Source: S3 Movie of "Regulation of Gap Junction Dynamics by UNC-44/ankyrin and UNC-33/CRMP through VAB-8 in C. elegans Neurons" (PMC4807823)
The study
The authors use the PLM touch neurons of the nematode C. elegans to study how gap junctions are regulated. They follow the gap junction channel protein UNC-9 (an innexin), mostly as a fusion with GFP.

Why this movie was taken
It belongs to a set of three locomotion movies made to test whether GFP on the short N-terminus of UNC-9 affects its function. The set covers unc-9(e101) mutants alone, mutants with GFP-tagged UNC-9 and mutants with untagged UNC-9. By its caption, this file shows an unc-9(e101) animal carrying untagged unc-9 cDNA under its own promoter (Punc-9, 2.5 kb; injected at 5 ng/ul). The strain table lists the untagged strain under Movie S2 instead, so the S2/S3 assignment is not fully certain. Single panel, transmitted light, no fluorescent marker shown: a worm on a plate surface, with tracks visible. Worm age, frame interval, playback speed and scale are not given; no clock or scale bar is visible in the frames supplied.

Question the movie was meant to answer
How does an unc-9 mutant carrying this transgene move?

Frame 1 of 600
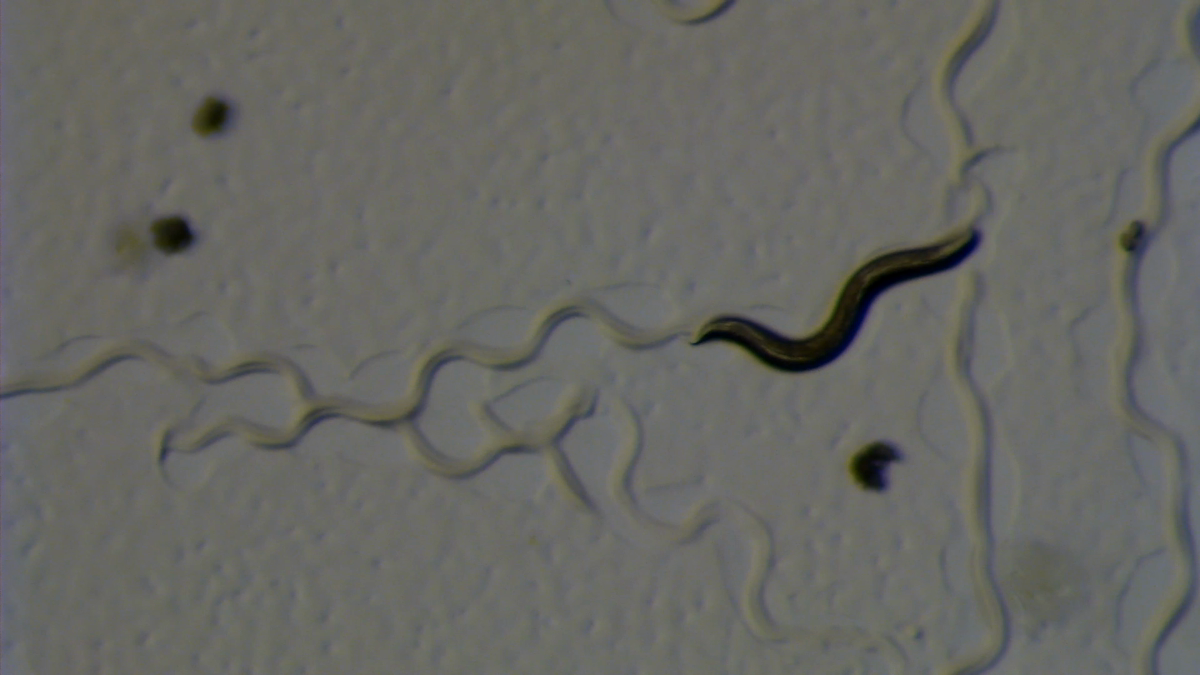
The system is the locomotor circuit of a crawling *C. elegans*. Premotor interneurons, chiefly AVB for forward and AVA for backward movement, drive B- and A-type motor neurons along the nerve cord. These excite body-wall muscle on one side while GABAergic neurons relax the opposite side, so dorsal and ventral bends alternate and travel along the body, pushing against the agar.

From other work, UNC-9 innexin forms gap junctions among neurons and between body-wall muscle cells, and UNC-7/UNC-9 junctions couple interneurons to motor neurons. Without UNC-9, worms make kinked, irregular bends and progress poorly. The movie asks how well a transgene, by its caption untagged *unc-9* under its own promoter, restores movement in *unc-9(e101)*.

Here the worm holds a smooth S of opposing bends, without a sharp kink, so dorsal and ventral muscles are contracting in a graded, alternating pattern. The finely tapered end is probably the tail, and the sinuous groove leading from it suggests the animal advanced head-first, with successive body regions following one path. Branched and dead-end grooves nearby could record reversals and turns, but other worms may have made them. One posture cannot show wave propagation, speed or rescue.

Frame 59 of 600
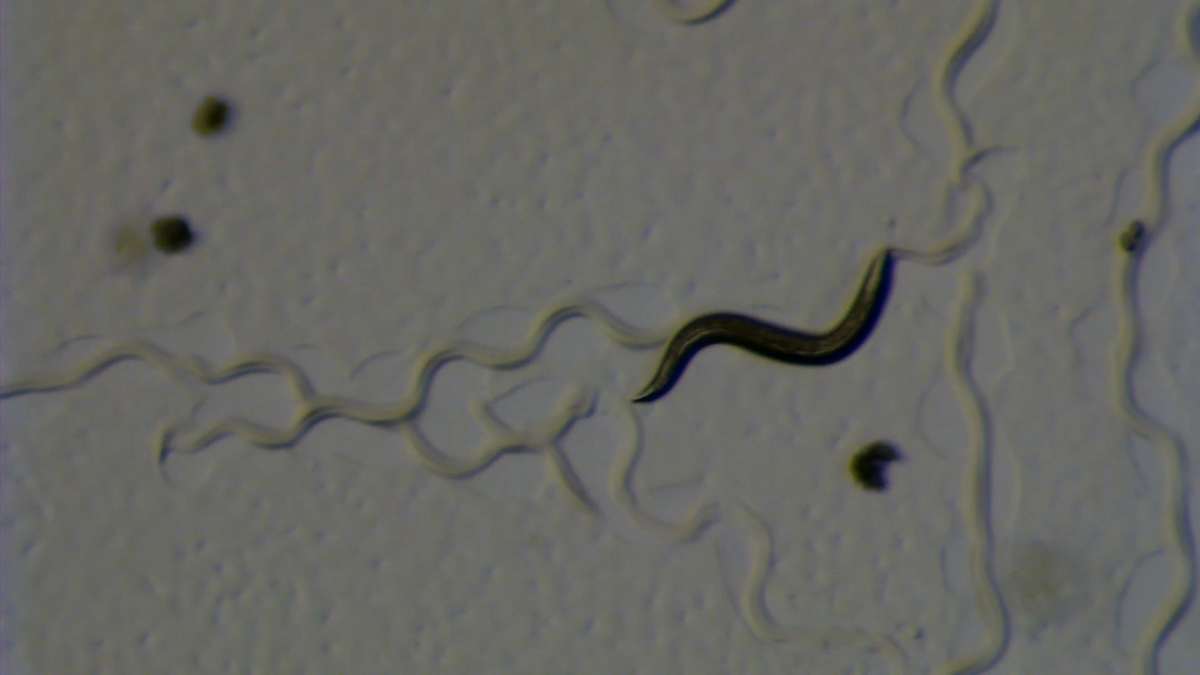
The locomotor circuit now answers a touch: the experimenter's pick crosses the animal just behind the head, and within a few frames the worm backs away from it. Before the touch it only crept tail-first by about 5% of its length and then almost stopped, so the contact, not ongoing movement, sets off the reversal. After it the body slides steadily, for roughly a fifth of its length in all. The bends stay nearly fixed on the agar while the body passes through them, so the contraction wave runs along the body opposite to travel, with little slip or kinking.

From other work, anterior touch activates ALM and AVM, which drive AVD and AVA, recruiting A-type motor neurons for reversal. That probably happens here, suggesting that sensory-to-muscle coupling works at least briefly. The leading tail leaves the old groove and cuts a new path.

The touched end is blunt and pale, perhaps the pharynx, and the opposite end carries a fine tail spike, so this is head withdrawal rather than forward escape through PLM, PVC and AVB. Rescue cannot be judged without the mutant alone.

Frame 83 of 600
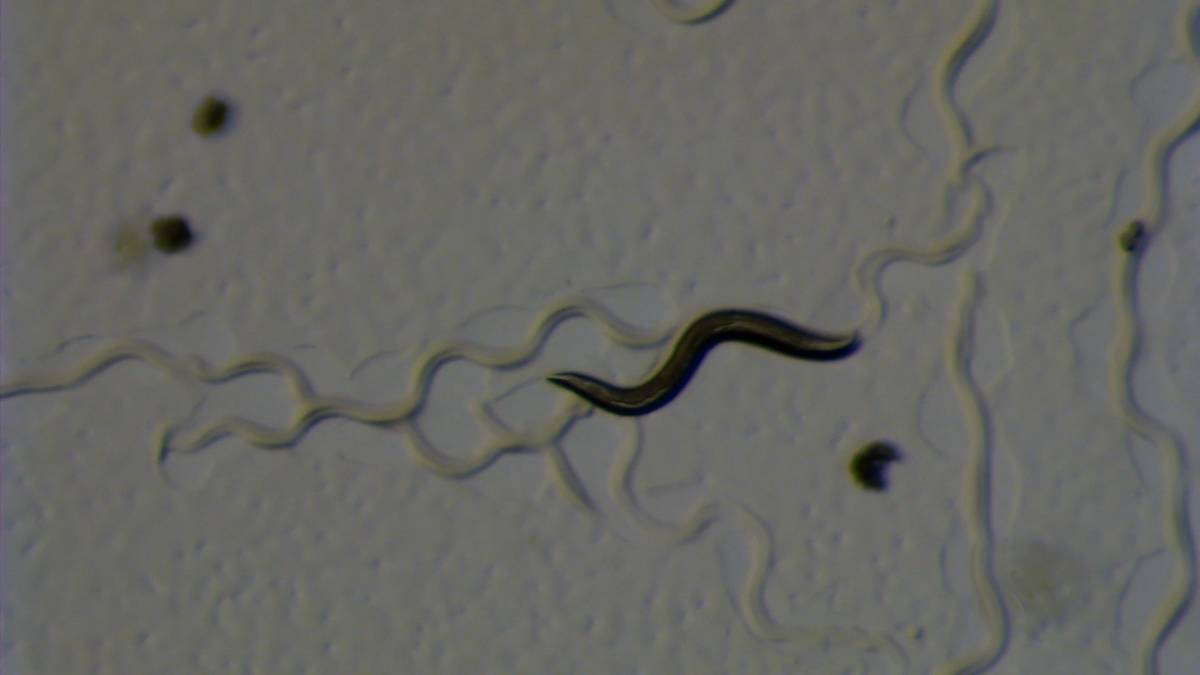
The worm keeps reversing after the touch is gone, so the backward state outlasts the stimulus. It slides steadily for about another quarter of its length without a pause, while its middle bend stays almost fixed on the agar. The leading tail curves the other way and forms a new bend as the rear one runs out at the trailing end, so alternating contraction is being renewed at the tail and passed toward the head. From other work, AVA driving A-type motor neurons sustains this; that is probably what continues here.

The trailing end briefly hooks inward more tightly than the body ahead of it, leaving a small side-wiggle in its groove, then straightens. Such an independent bend fits a head with its own neck muscle control and modestly supports my head assignment, though a tail curl remains possible. The smooth wave argues against severe uncoupling of the body-wall motor system in this stretch, but not for full rescue.

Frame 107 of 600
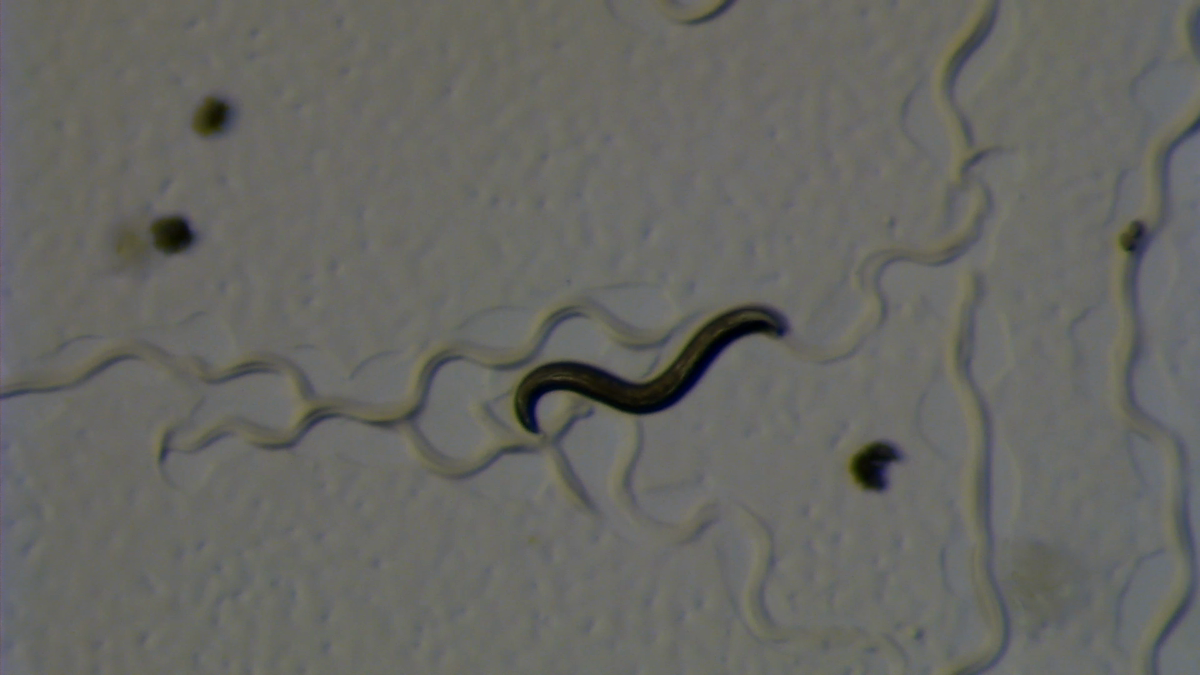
The worm is still reversing, and its leading tail now bends much more deeply. The body slides tail-first by about another fifth of its length while the two central bends stay nearly fixed on the agar. Just behind the advancing tip, the muscle on one side keeps shortening, so a shallow curve grows progressively into a tight hook. The older bend runs toward the trailing end, which follows a smooth groove and curves as it passes through.

In other work, A-type motor neurons generate rhythm themselves and AVA drives them; strong posterior A activity probably deepens this bend. The hook could be a steering bias or uneven coordination, but it builds smoothly, unlike an abrupt kink.

Sustained reversal alone is a weak test of rescue. Published work on innexin mutants reports that losing UNC-7/UNC-9 coupling to A neurons shifts the motor balance toward A activity, favouring kinking and backward movement. Sustained forward crawling would be more telling, and this stretch shows none.

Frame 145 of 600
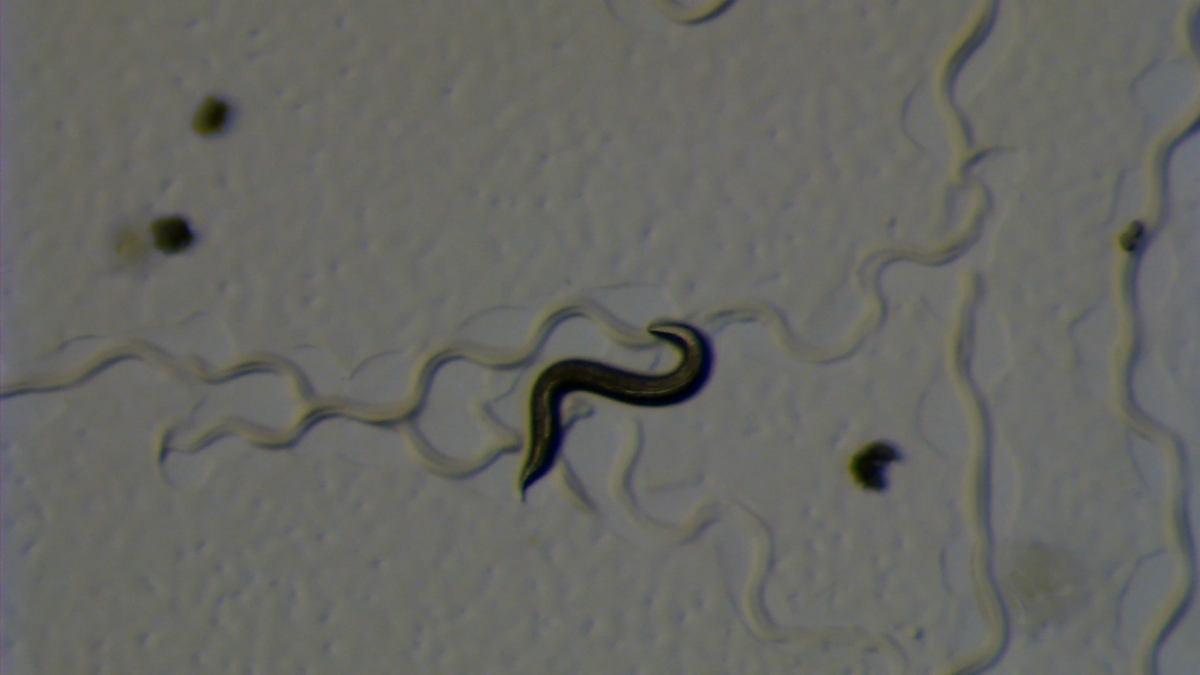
The worm stops reversing and begins a turn: after another fifth or so of a body length the tail comes to rest, and the head swings into a deep bend. The tail hook first passes into the body as a bend of nearly a right angle. The head then straightens, curves the opposite way and folds back on itself. While the fold is still tightening, the tail starts to draw back out of its tip position by a few percent of the body length, so the contraction wave has already turned round and the forward circuit is starting to engage as the turn forms. The resting end shows a fine tail spike, and the folding end is blunter and pale inside, which fits the head assignment.

In other work, touch-evoked reversals, especially long ones, often end in a closed omega turn that starts as a steep ventral head bend when forward movement resumes (PMC3614513); AVA activity falls and head motor neurons such as SMD and RIV are thought to drive the steering. That is probably beginning here, though the head has not yet crossed the body and the ventral side cannot be identified anatomically. The fold builds smoothly, so it need not mean kinking. Whether forward crawling follows remains the useful test.

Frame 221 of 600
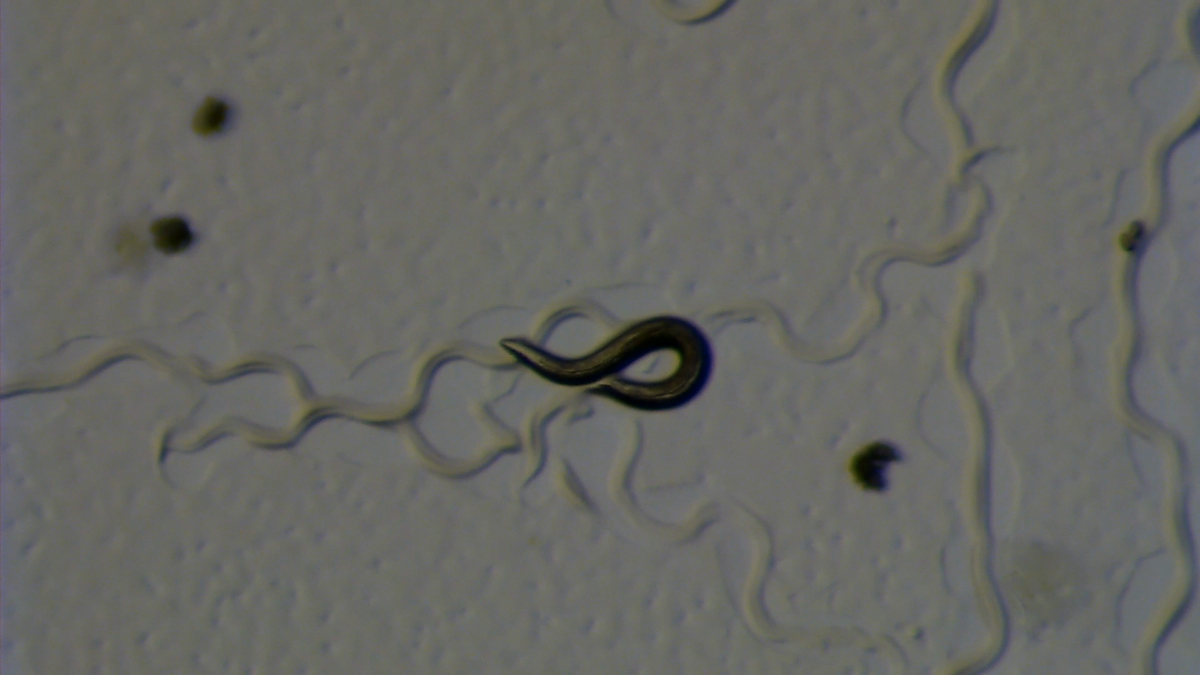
The worm completes its turn and carries on the switch from reversal to forward movement, giving the first sign of the more useful test. The head tightens its fold, slides back alongside the body to the tail, nearly pauses there, then pushes past it and bends the opposite way. This is a closed omega-like turn that leaves the head pointing almost opposite to its old heading. The deep bend stays nearly fixed on the agar while about 40% of a body length passes through it, and the tail follows, leaving its groove empty. The bend is therefore moving tailward along the body, as in forward crawling.

In other work, AVB couples to B-type motor neurons through junctions that need UNC-7 in AVB and UNC-9 in the B neurons (PMC2694797), and B neurons pass bends backward by sensing curvature. That is probably resuming here. The near-pause may reflect head-tail contact or hesitant recruitment of the forward circuit. One turn exit shows coordination, but not yet sustained forward crawling or rescue.

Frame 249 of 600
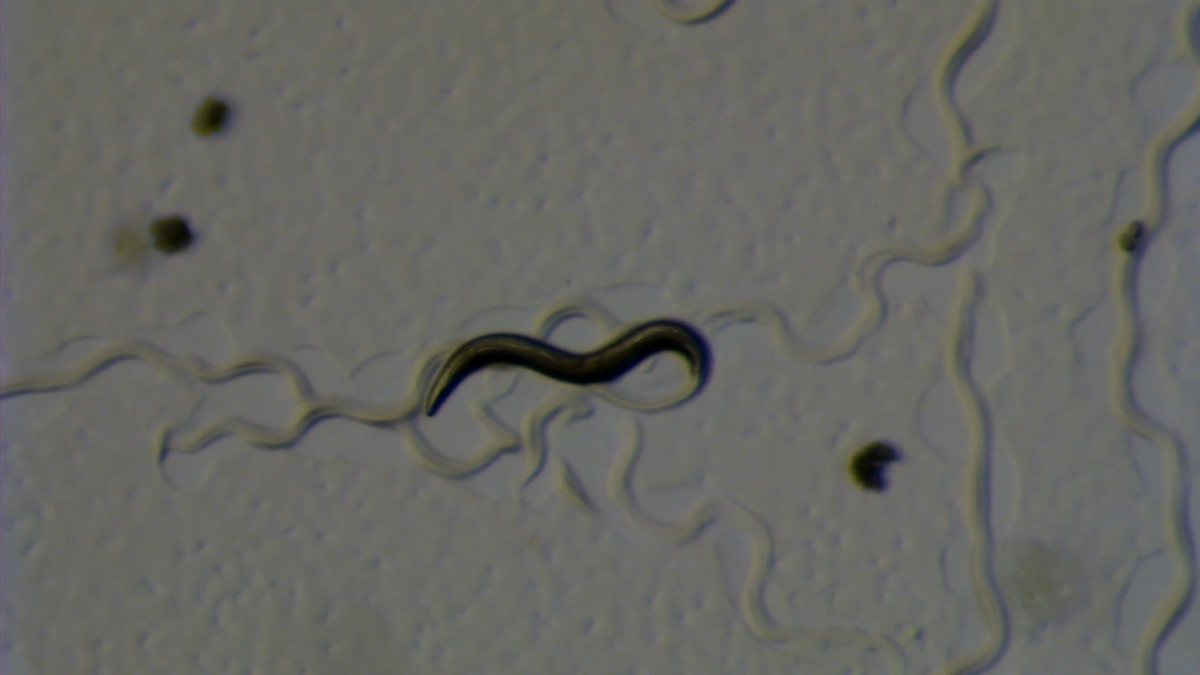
The worm now crawls forward without interruption, so the forward state has outlasted the exit from the turn. It advances by about another third of its length at a fairly even pace, and the tail slides round the old omega bend and leaves its groove empty. The head swings to the opposite side and forms a new bend. That bend and the two older ones stay nearly fixed on the agar as the body passes through, so the wave is renewed at the head and travels tailward with little slip.

Head motor circuits probably start each bend and B-type motor neurons, driven by AVB, probably pass it back. The steady advance makes the earlier near-pause look more like head-tail contact than a lasting failure to recruit the forward circuit. The smooth curves, without kinks or stalls, are what restored UNC-9 coupling would predict, but this is less than one full wave cycle and needs comparison with *unc-9(e101)* alone.

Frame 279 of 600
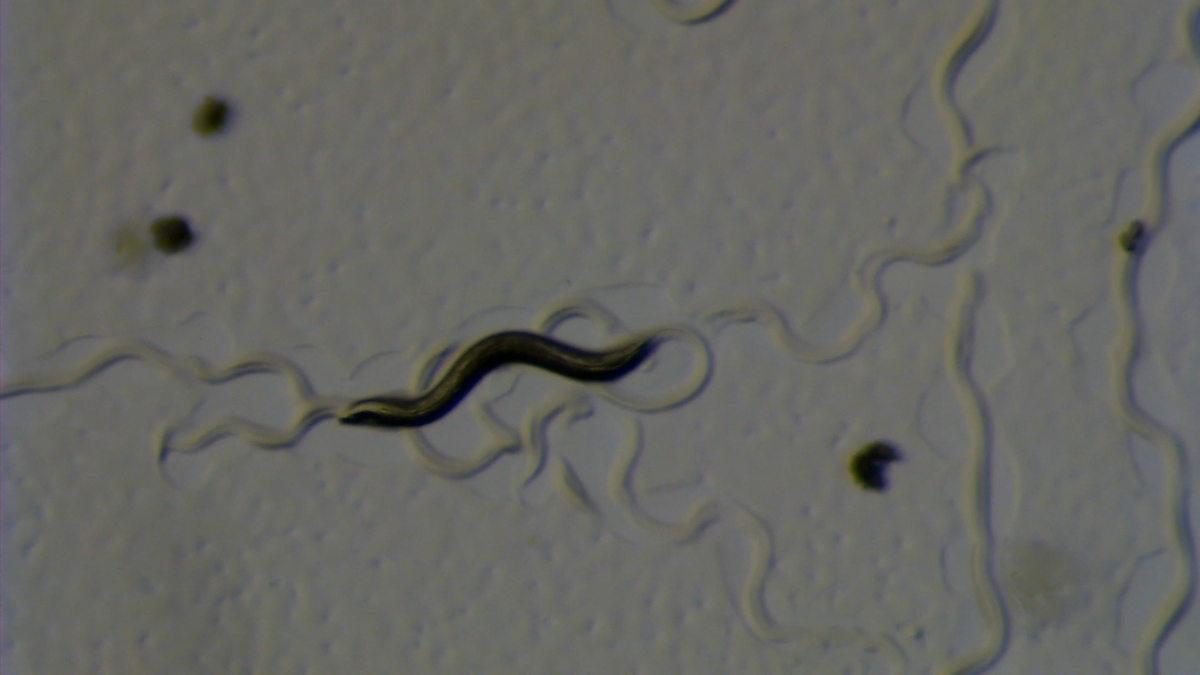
The forward circuit keeps running, and one bend has now travelled from head to tail: the omega bend made during the turn runs out behind the tail, which straightens as it leaves that loop. The worm gains about another quarter of a body length, a little slower than before, easing midway and then picking up. The next two bends stay almost fixed on the agar as the body passes through them, while the head starts a new, shallower one, so the normal head-to-tail sequence is being renewed.

The nose reaches an old groove, flexes briefly to the other side during the slower phase, then extends along it. Independent head and neck motor control probably produces this small swing while B-type motor neurons keep the body wave going; the groove may also guide the nose mechanically.

Slowing without kinking or reversal looks more like modulation than failed coupling. That fits functional UNC-9, but the mutant-alone comparison is still missing.

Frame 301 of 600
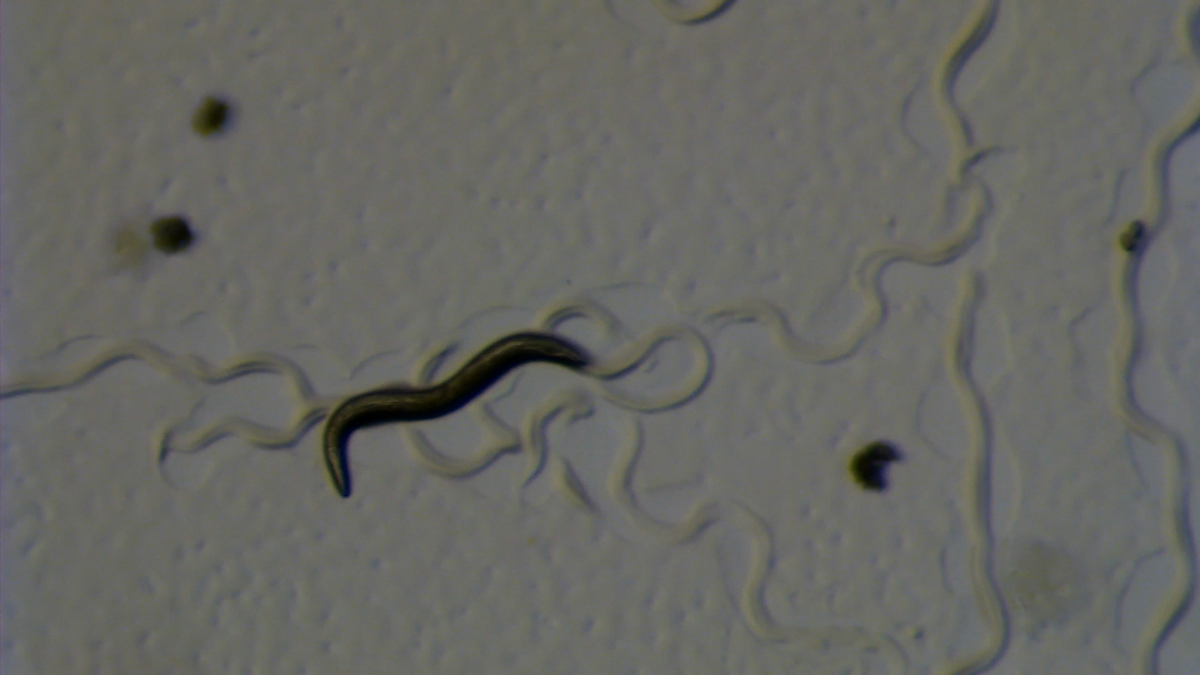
The forward circuit now steers: the head flexes progressively to one side, pulls away from the old groove and forms nearly a right-angle bend while the body keeps advancing by about another quarter of its length. The corner stays almost fixed on the agar as the neck feeds through it, and the rear bend runs out at the tail. The wave is thus still starting at the head and travelling tailward.

The deep bend alternates correctly with the shallower one behind it, and it shortens the same body side as the omega fold. Head and neck motor neurons probably bias that side while AVB-driven B-type motor neurons keep the body wave running. By leaving the groove, the nose weakens my earlier suggestion that the groove was guiding it.

Bend depth is uneven, so slightly imperfect coordination remains possible, but the gradual build-up and uninterrupted advance look more like steering than a kink.

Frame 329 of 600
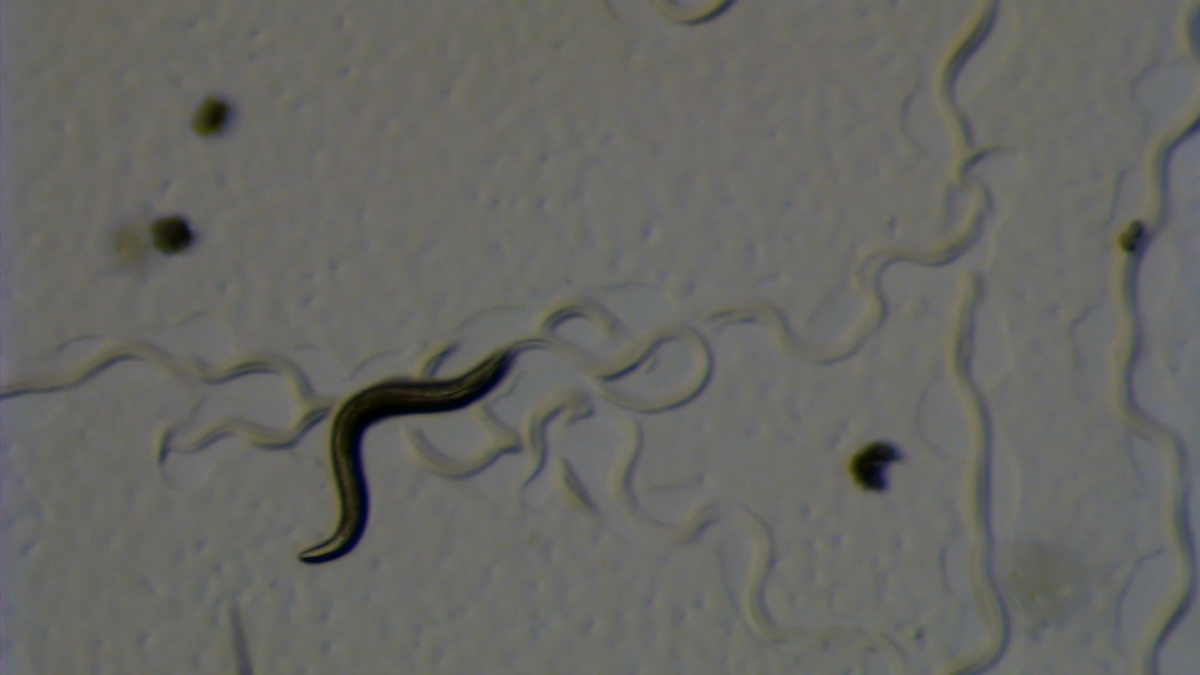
The forward circuit completes the steering bend and starts the opposite one, so head alternation continues after the sharp turn. The nose first curls slightly further to the side it was already favouring, then straightens and swings the other way into a clear hook. Meanwhile the body advances about another quarter of its length at a fairly steady pace. The right-angle bend stays almost fixed on the agar as more of the anterior body passes through it, and the rearmost bend runs out at the straightening tail. Opposing head and neck motor neurons are probably taking over in turn, while B-type motor neurons pass each bend back.

This supports steering over a persistent kink: the deep bend moves tailward rather than locking the neck.

The pick returns as a blurred shape near the head, then hovers ahead of it without visible contact. The worm does not reverse, so this interval offers no second touch response, only continued forward crawling compatible with functional UNC-9.

